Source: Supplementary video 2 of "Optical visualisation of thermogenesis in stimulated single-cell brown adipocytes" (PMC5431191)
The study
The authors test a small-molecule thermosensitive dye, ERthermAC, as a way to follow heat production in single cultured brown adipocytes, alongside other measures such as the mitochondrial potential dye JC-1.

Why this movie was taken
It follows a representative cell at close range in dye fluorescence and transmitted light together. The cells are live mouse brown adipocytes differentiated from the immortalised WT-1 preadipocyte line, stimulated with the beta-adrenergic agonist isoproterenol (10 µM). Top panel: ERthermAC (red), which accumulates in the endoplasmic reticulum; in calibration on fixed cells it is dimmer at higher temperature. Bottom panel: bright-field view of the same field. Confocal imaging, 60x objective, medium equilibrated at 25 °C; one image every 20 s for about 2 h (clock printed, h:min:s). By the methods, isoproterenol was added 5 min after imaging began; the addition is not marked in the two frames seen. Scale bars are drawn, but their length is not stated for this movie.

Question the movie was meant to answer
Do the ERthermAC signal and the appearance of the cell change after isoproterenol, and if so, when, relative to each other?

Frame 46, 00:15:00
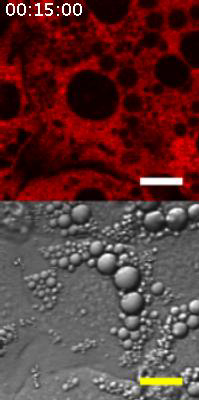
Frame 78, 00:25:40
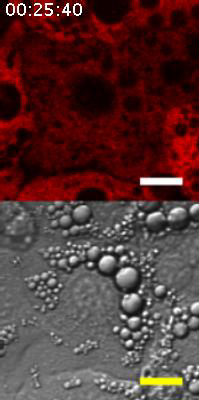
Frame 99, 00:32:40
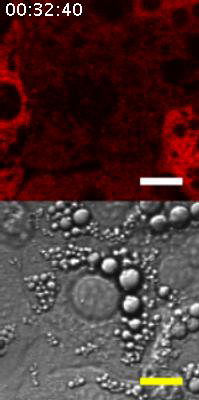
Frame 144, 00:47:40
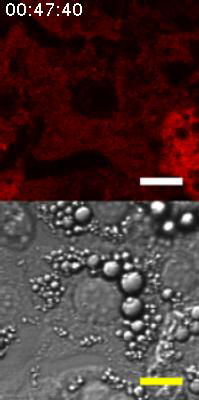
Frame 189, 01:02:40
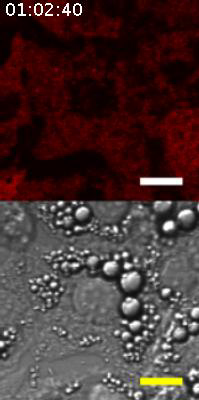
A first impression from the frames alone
All-or-none ERthermAC loss, cell by cell, with latencies over 30 min apart and sharp boundaries at cell borders. Seen: each responding cell keeps its dye, then loses most of it within minutes, from 22:40 (upper-right) to about 01:06:40 (end of the lower-right cell's fall), while a touching neighbour stays bright. The lower-left region never steps down. Established: agonist reaches all these cells together, and heat equalises between touching cells far faster than minutes. Inference: the step reports a private switch in each cell, such as a mitochondrial or fatty-acid threshold, more than its temperature. The order is not simply nearest-neighbour, because the lower-right cell touches the central cell yet falls last. The variation in waiting time may hold the more interesting biology: receptor number, droplet load, mitochondrial reserve, or accumulated light or fatty-acid stress.

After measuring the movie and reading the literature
Brown fat cells switch one by one
After the same stimulating drug, seven neighbouring brown fat cells each lost most of a heat-sensitive dye's glow within minutes but up to about 38 minutes apart, as the source paper already reports; why each cell waits is not known.

Brown adipocytes given isoproterenol together do not respond together. Seven of seven scored cells lose most of their ERthermAC signal, with half-fall times from about 23-24 to 62 min and each fall taking 3-7 min; one small edge patch does not step. The first reader's observation is right. Several cells decline slowly beforehand, and five of seven undershoot and partly rebound. Neighbours falling separately in one image rule out a whole-frame focus change, and there are no duplicated frames. An early upper-left drop coincides with drug addition.

This movie is a crop of Supplementary video 1. Staggering repeats in two separate recordings, JC-1 and human cells.

The tests that would show the cause cannot be run here: dye and mitochondrial potential in one cell, UCP1-null, low light, viability. The mechanism is therefore untested. Of the proposed tests I could run some. Nearest-neighbour latencies are no more alike than chance (p=0.65, 24 cells or fragments); an earlier p=0.035 counted fragments of one cell as neighbours. Latency is unrelated to initial dye, projected area or dark fraction (27 fragments). Only strong effects are excluded.

The likeliest explanation is that each cell reaches its own mitochondrial transition. JC-1 shows similar staggering in a separate culture, and FCCP abolishes the lag. That the dye mainly reports cell temperature is doubtful by inference: keeping a cell 17 K warm would take milliwatts against the authors' 0.5 nW. ER-local heating is not tested.

Several measurements count against a tidy story. My troughs (0.13-0.18 of baseline) are deeper than the paper's mean for this cell, near 0.45, so amplitude is weak evidence. DIC texture changes with the fall in only two of four boxes; in the lower-right box it changes over 30 min earlier. Four of five cells have internal timing gradients of 0.8-3.1 min, so within-cell waves are not excluded. Thinning and lasting injury remain possible.

The source paper reports the finding: different time points per cell, 11 of 41 non-responders, traces in Figs 2B and S8, flat vehicle, and a call for work on the staggered kinetics. The nearest other paper opened, PMC5518710, describes a per-cell calcium and pH transition with depolarisation. The finding is real and already published; what is left is two small null tests.

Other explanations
1. True heating at random times (authors): fits the fall, JC-1 and flat vehicle; hard to fit with cell-average heat diffusion. Local ER warming may contribute. About 15% as main cause of the intensity loss.
2. Thinning/retraction from the optical plane: evidence mixed. DIC texture changes with the fall in 2 of 4 boxes (central, lower). It rises gradually from before the fall in the upper-right corner. In the lower-right box it changes at 24-30 min, over 30 min before that cell's dye falls at 62 min, with only a small rise (0.98 to 1.12) then; the box may include the neighbour. ER-Tracker mean stays flat (Fig S14), but staggered steps are not obvious there either. About 15%.
3. ER alkalinisation: coincident; the paper's calibration gives 8.5% only. Minor.
4. Injury or permeability transition, e.g. fatty acids in serum-free medium: responders end at 0.22-0.42 of baseline (raw, excluding the misplaced upper-left box), and in 1 of 1 pH cell the ER turns punctate abruptly. No viability dye or inhibitor. About 25% as the nature of the switch; untested.
5. Light damage/bleaching alone: vehicle flat (Fig 2B, 31 cells). Below 5%. Light plus agonist was not tested.
6. Whole-frame focus or splice: excluded.
7. Spread between neighbours: not detected (JC-1 p=0.48). One test did favour it (p=0.035), but it counted fragments of one cell as neighbours; it is not proof of absence.

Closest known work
PMC5431191 (source, opened): nearest; the same staggered per-cell loss with vehicle, FCCP and JC-1. Left as new: only two small null tests (neighbours, predictors).
PMC5518710 (passages opened): stimulated brown adipocytes go through a polarised phase, then a within-cell Ca2+/pH wave with fission, swelling and depolarisation, then proton leak. Same: delayed per-cell mitochondrial transition. Differs: no ERthermAC; my central cell shows no wave, 4 others have weak gradients.
PMC5680398 (passages opened): heterogeneous depolarisation/hyperpolarisation between brown adipocytes, only partly explained by HSL or UCP1 level; concerns sign and amplitude, not latency.
PMC7334226 (passages opened): adrenergic permeability transition in NCLX-null cells; bears on rival 4.
PMC5635136 (passages opened): polymer thermometer in brown adipocytes, cites this result. PMC5942359 (passages opened): review. PMC5784886 (listing only): heat-gradient objection.

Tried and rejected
Global focus, splice, duplicates: rejected. Upper-left 5-min drop as early responder: rejected (drug addition). Neighbour similarity: p=0.035 with fragments, p=0.65 after merging by hand-read centroids and rounded times; merging was done after seeing the first result. Latency predictors: none in Video 1; JC-1 x-position rho -0.39, p 0.03, one of ten tests on fragmented cells, not corrected. Absence of within-cell wave as a general claim: withdrawn (1 of 5 cells flat). 'DIC changes with every fall': withdrawn (2 of 4 boxes). Undershoot in all cells: withdrawn (5 of 7). Amplitude beyond calibration as strong evidence: withdrawn. Video 1 as an independent repeat: rejected.

